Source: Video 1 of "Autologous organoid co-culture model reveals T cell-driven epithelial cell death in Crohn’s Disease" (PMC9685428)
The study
The authors grow organoids from human ileal crypts and coculture them with mucosal lymphocytes from the same person (autologous), comparing Crohn's disease patients with controls who had surgery for colon cancer, to study how the two cell types affect each other.

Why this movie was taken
To watch living lymphocytes and organoids together in Matrigel by two-photon microscopy. Organoids were stained with a far-red cell tracker and lymphocytes with anti-CD45-Pacific Blue. The file has no colour key; most likely orange is the organoid tracker and blue is CD45, with pinkish cells where the signals overlap. Single panel, 3D rendering in a box. One image every 5 min; the printed clock runs from 0 to about 11 h 23 min (the text says 10 h). Scale bar 50 µm. A rainbow time bar sits by the clock. The caption does not say whether the donor is a patient or a control, or whether LPS or antibodies were added.

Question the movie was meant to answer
How do the lymphocytes move and behave around the organoids over time?

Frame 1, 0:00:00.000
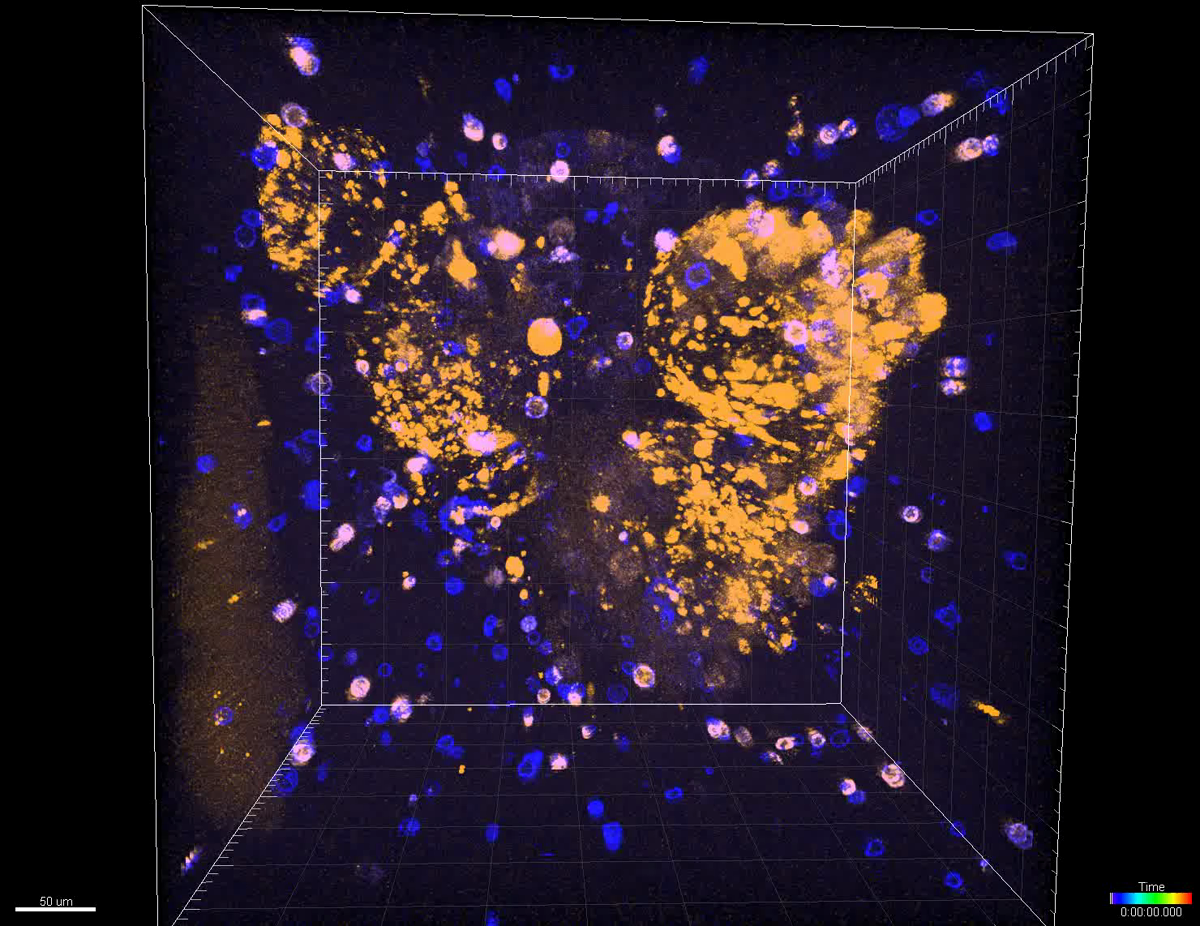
Human ileal crypt organoids share a Matrigel with mucosal lymphocytes from the same donor, rebuilding in part the meeting of gut epithelium and immune cells. Such organoids are normally hollow epithelial sheets with the apical side facing the lumen and the basal side facing the gel, so lymphocytes approach from the side they would meet in the lamina propria. In the intestine, some lymphocytes crawl along the epithelium or enter between its cells, guided by chemokines and integrins such as αEβ7 binding E-cadherin. The movie asks whether these cells search, linger or enter here.

At the start, the lymphocytes are scattered through the gel as mostly round, single cells, many with CD45 outlining the plasma membrane as a ring. Several lie over or beside the organoids, but the projection cannot show whether they touch or have entered. The large organoids keep curved, shell-like outlines; their tracker is patchy, perhaps from uneven loading, dye held in vesicles, or damaged cells. Many CD45-positive cells also carry signal in the tracker channel, probably dye taken up from the medium or epithelial debris, though dying cells or spectral overlap could do the same. Motility cannot be judged yet; round shapes fit resting, freshly embedded or dying cells.

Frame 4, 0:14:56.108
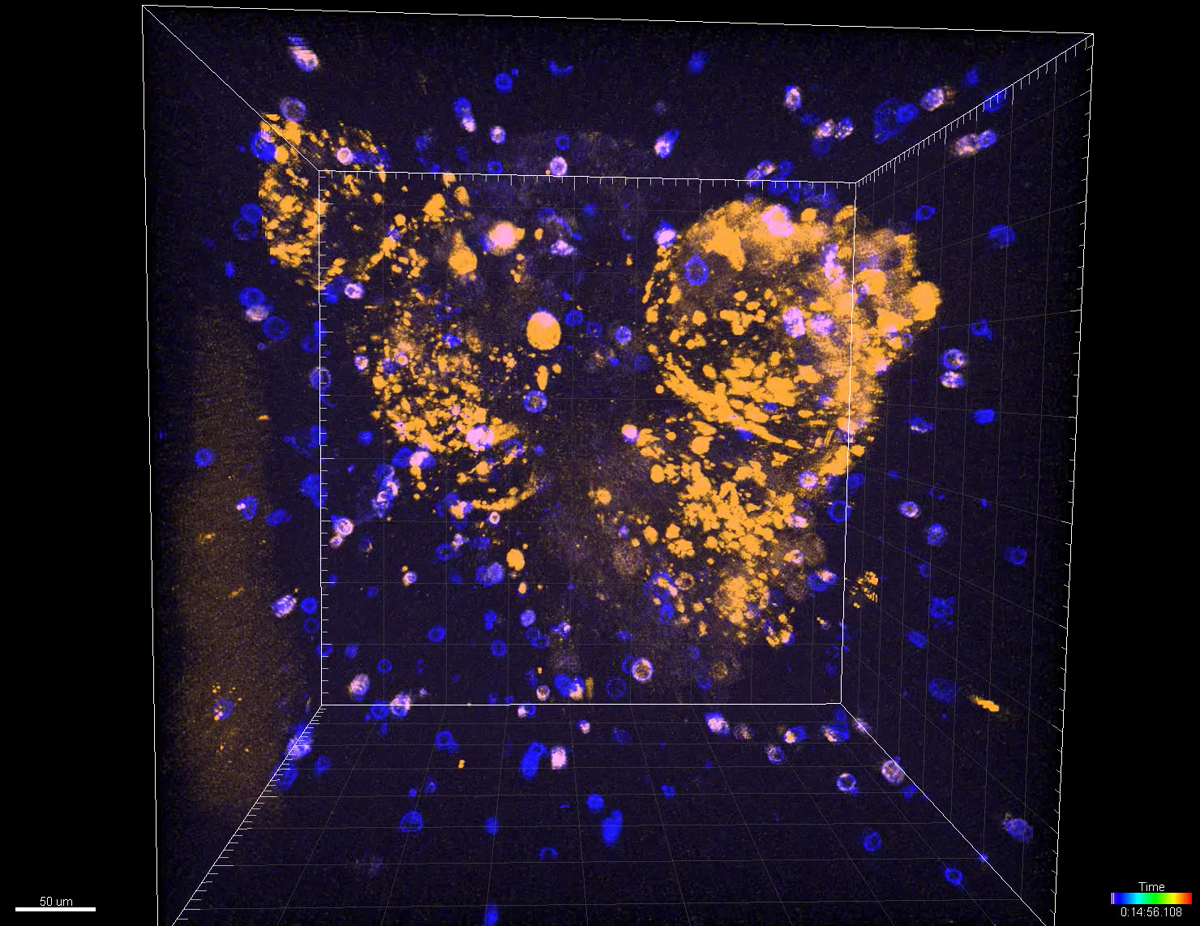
Most lymphocytes are holding their places while a minority crawl, whichever labels they carry. In the open gel, about three quarters of the cells with both CD45 and tracker, and slightly more of the CD45-only cells, stay within about 6 µm of where they were over ten minutes, so carrying tracker does not mark a less motile group. In the gap between the organoids, a CD45-only cell near the bright round body is stretched at about 5 min, and small round cells occupy new positions there by 15 min. This fits amoeboid crawling, in which actin and myosin push and squeeze the cell through gel pores. In other tissues, T cells can travel several cell lengths in 5 min, so identities here are uncertain.

Tracker is already leaving the leukocytes: the share of gel cells carrying it falls from about 44% to 36%, which could be efflux, leakage or bleaching of a weak signal.

A CD45-ringed cell overlying the large organoid turns irregular, then rounds up again without leaving, so staying put does not mean it is inactive. It may be probing or adhering to the epithelium, but entry cannot be shown. The organoids keep their overall form, with no visible lymphocyte-driven disruption yet.

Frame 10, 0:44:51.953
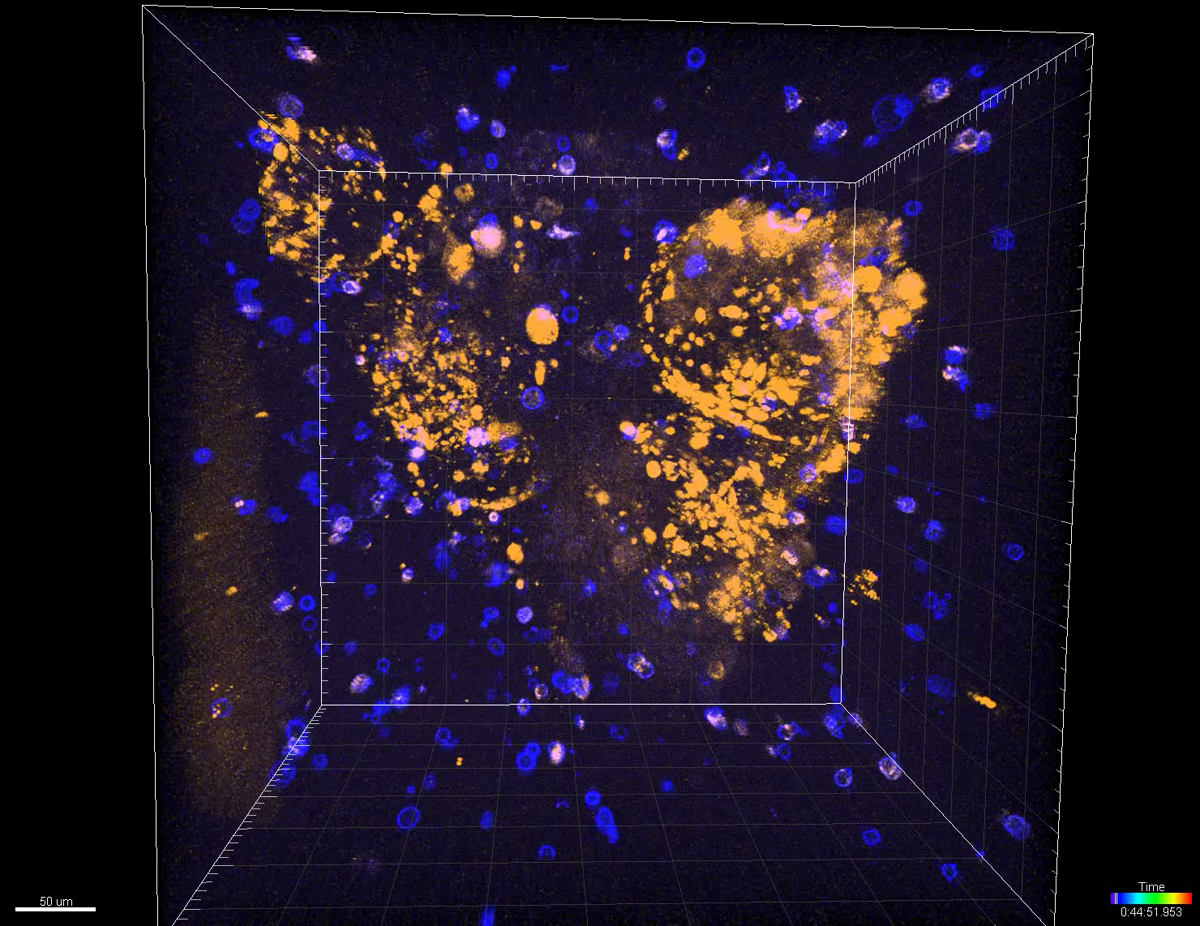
The lymphocytes remain mostly sedentary, with a motile minority moving among them, while tracker fades from them. Nearly two thirds of CD45-positive sites are still occupied after 30 minutes, far above chance, so this is not a general rush toward the epithelium. Over the same time the share of gel leukocytes carrying tracker falls from about 36% to 24%, and faster than tracker dims in the organoids, so the cells probably leak or export it, though bleaching of a weak signal may add to the loss.

In the gap beside the bright round body, a CD45-only cell appears next to another lymphocyte by about 30 min and still lies there at 45 min. It may have paused in contact, although depth could separate the two.

The CD45-ringed cell over the large organoid remains there, changing from an open ring to a smaller, more filled, irregular shape. Its persistence favours adhesion or confinement over a brief pass, perhaps through integrin binding, but rotation or dying in place would also fit, and entry is not shown.

The large organoid's outer lobe shifts slightly inward beyond the shared drift, probably through epithelial rounding or contraction. Its overall shell persists, and nothing ties the change to lymphocytes.

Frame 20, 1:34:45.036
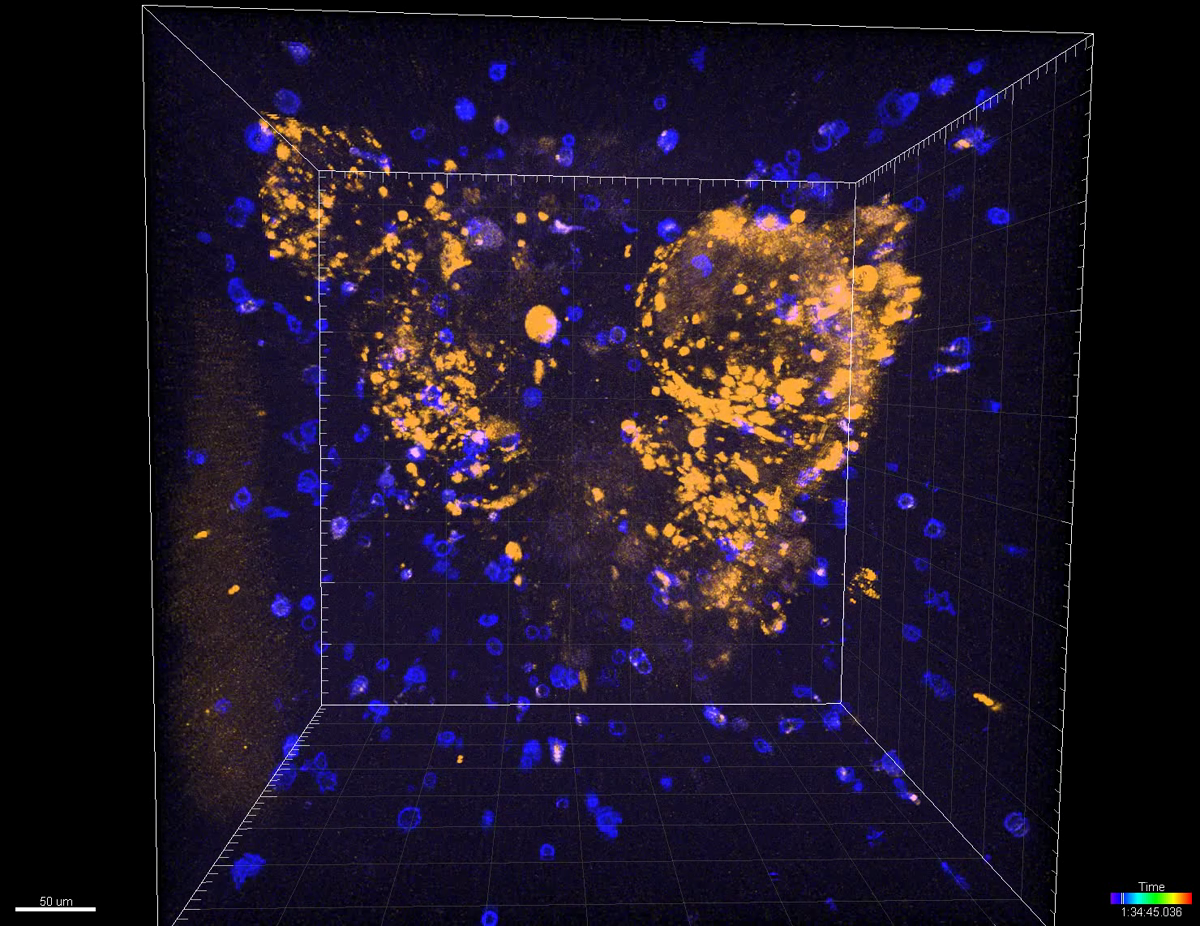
The lymphocytes remain a mostly non-migrating population that is losing its tracker. About two thirds of CD45-positive sites stay occupied for 50 minutes, and the share of gel leukocytes carrying tracker halves, from about 24% to 11%, while dim organoid tracker falls by only about a tenth. Dye export or leakage from small cells would explain this, with bleaching of a weak signal as a partial alternative. The large double-positive cell between the smaller organoids is part of this loss, so its fading need not mean that its membrane broke.

The lymphocyte pair in the gap stays together for the whole interval; one partner changes from crescent-shaped to compact while the other keeps a speckled round outline. A lasting contact is likely, though the two could lie at different depths.

The CD45-ringed cell over the large organoid reopens from its filled shape into a ring, elongates slightly around 1 h 10 min, and looks more filled again by the end, all at nearly the same site. It could be a live, adherent cell changing shape, or one whose equator moves in and out of the sampled depth. CD45-positive signal also persists at that organoid's upper rim with a changing outline.

The large organoid keeps its shell, but its outer lobes become more ragged, probably through epithelial remodelling or shedding; no lymphocyte attack is evident.

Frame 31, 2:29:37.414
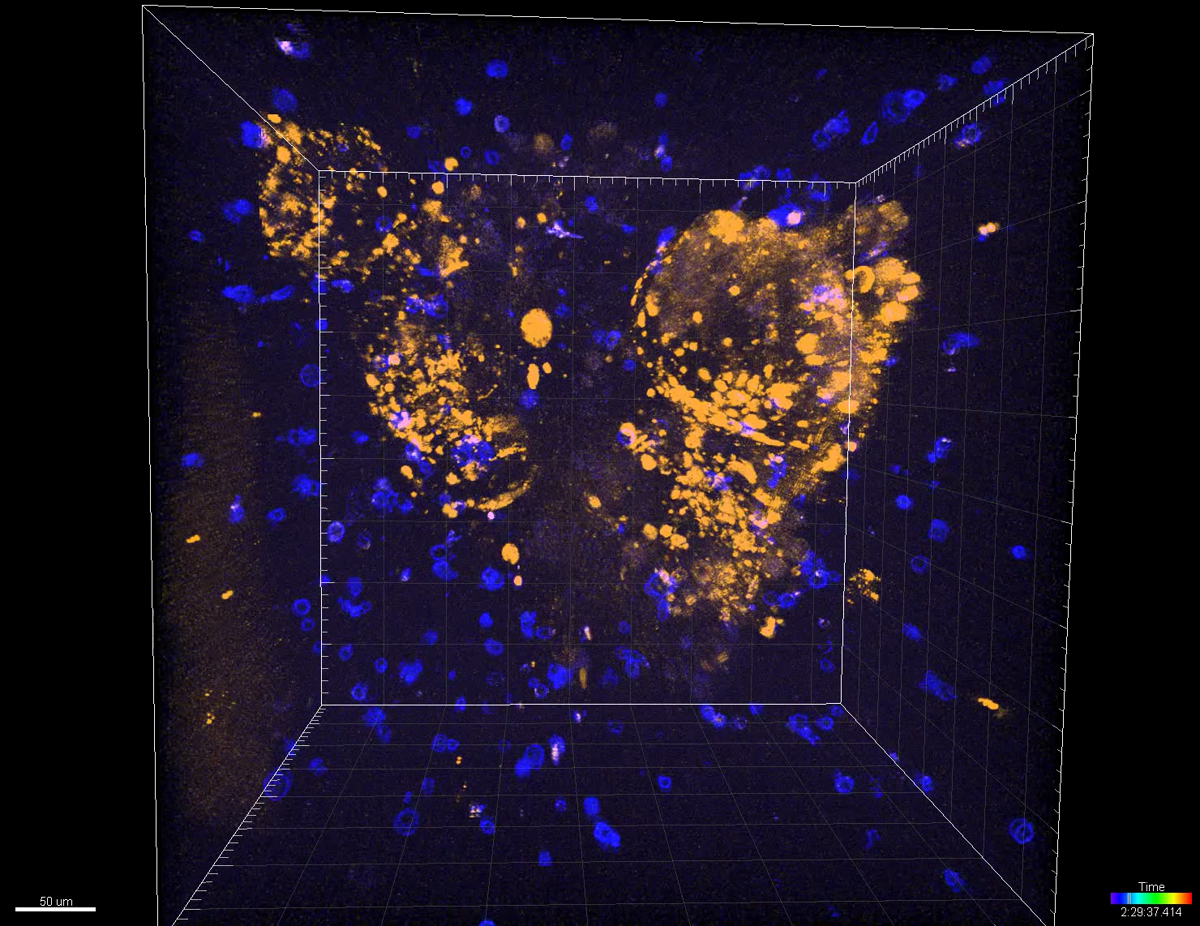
The lymphocytes keep surveying locally, but one long stay ends. The CD45-ringed cell over the large organoid is an open ring at about 1 h 45 min, turns irregular by 1 h 50 min, is reduced to faint CD45-positive pieces by 1 h 55 min, and is gone about ten minutes later. Death by fragmentation fits this sequence; crawling out of the sampled depth is also possible. Other CD45-positive cells persist at the organoid's upper rim, and the pair in the gap and the cell beneath the bright round body also hold their sites, so long stays are not rare.

Beyond the large organoid, a CD45-positive cell crosses the gel between about 2 h 15 min and 2 h 30 min with a bright tracker-positive load behind it, moving some 15–20 µm every 5 min in projection. Epithelial debris stuck to its rear or held inside it is likely, so carrying such material does not stop a leukocyte from crawling.

In the upper gap, a double-positive cell holds position in an elongated, branched form. CD45 marks all leukocytes, so it could be a myeloid cell as well as a probing lymphocyte. The large pale cell between the organoids has nearly lost its tracker. A rounded double-positive profile appears over the large organoid's outer side at about 2 h 10–25 min and is gone by the end, probably a passing cell. The organoids remain intact in overall form.

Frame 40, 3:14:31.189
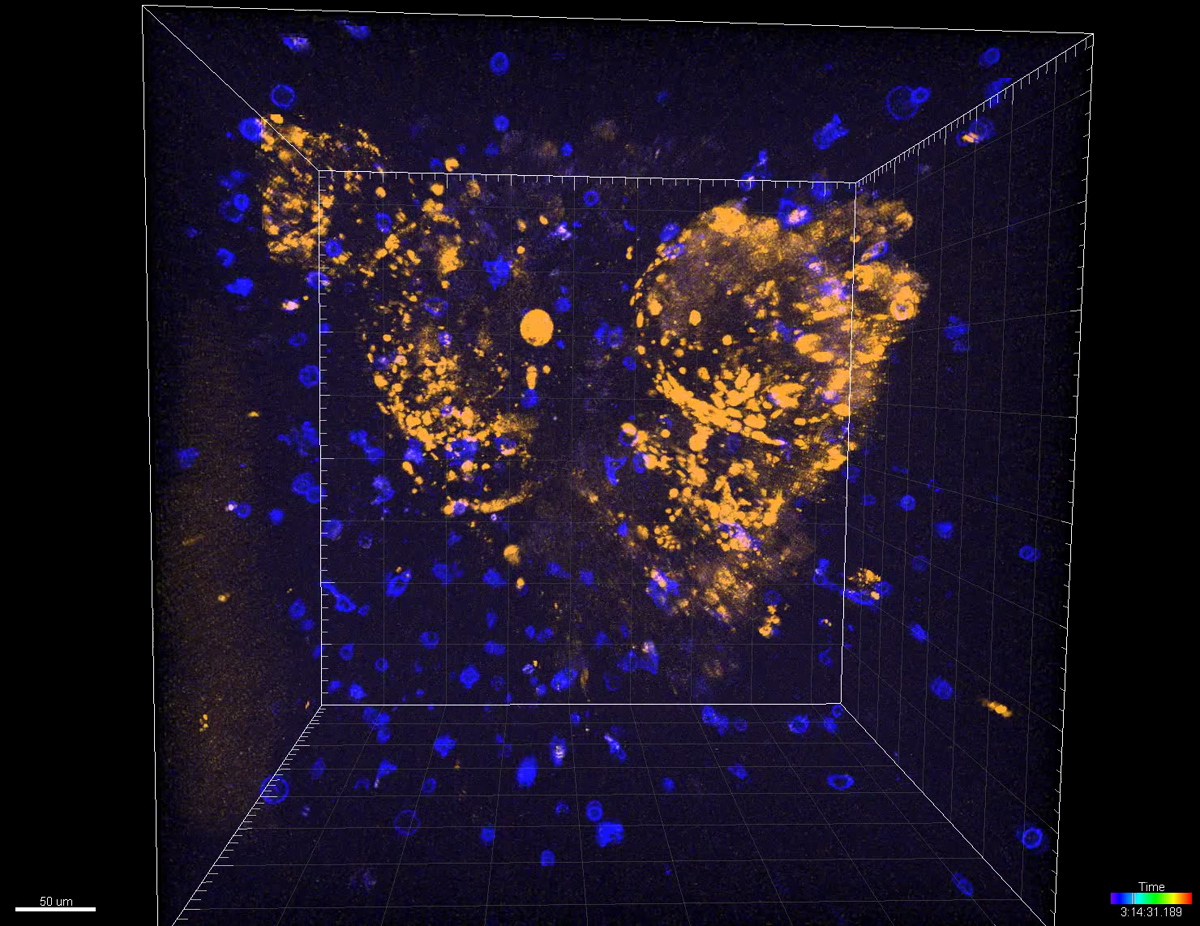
The lymphocytes continue to combine local retention with short excursions. The CD45-only ring beneath the bright round body stays at its site for the whole 45 minutes; a cell has been there since the start, first with tracker and now without. A second CD45-only ring on the body's other flank and the pair in the gap also stay, so several cells are held for hours, by adhesion or by the gel.

Other cells pass between them. A CD45-only cell appears beside the body at about 2 h 50 min and lies clear of it in the next frames, and an irregular one spreads in the gel farther off at 3 h 15 min. A CD45-positive cell with a tracker spot comes up beside the ring at about 3 h 05 min and has gone within ten minutes. These visits fit amoeboid crawling, and nothing shows that the body attracts the cells.

The branched double-positive cell in the upper gap keeps its branches for much of the interval, then looks more compact without leaving. It may have retracted actin-based protrusions, or its branches may have left the sampled depth. CD45-positive cells persist over the lower end of the smaller organoid, but their cluster loosens. An elongated CD45-positive cell now lies beside tracker-positive fragments beyond the large organoid; passing or debris sampling are both possible.

The epithelial shells persist, with modest remodelling of the large organoid's outer lobes and no demonstrable lymphocyte-driven damage.

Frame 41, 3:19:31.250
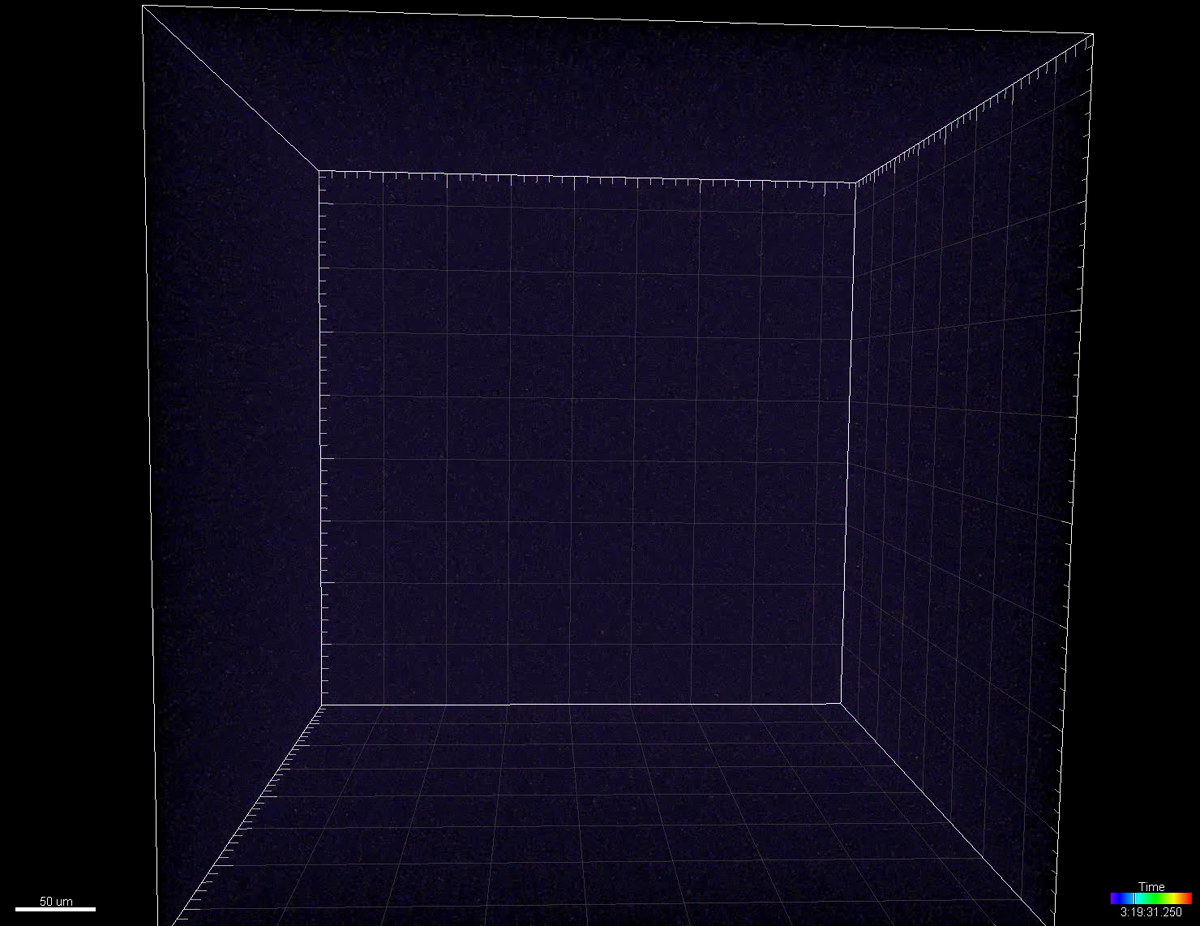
The state of the lymphocytes and organoids is unknown at this time point, because CD45 and tracker signals are both absent from the whole volume. No cellular process plausibly explains this. Death, dye leakage or CD45 shedding would strike cells unevenly and leave debris or residual stain, and migration could not remove anchored organoids within 5 min. Bleaching would also be unlikely to erase two different dyes together, so a lapse in illumination or detection is much the likeliest cause.

The blank therefore says nothing about survival, adhesion or epithelial damage, and the earlier picture of local retention with short excursions stands. It does break the tracks: a motile lymphocyte could travel several cell lengths unseen, so the CD45-only cell beside the bright round body and those at the large organoid's rim cannot be followed through it. If signal returns, a shift shared by organoids and lymphocytes would suggest movement of the sample or focus, not migration.

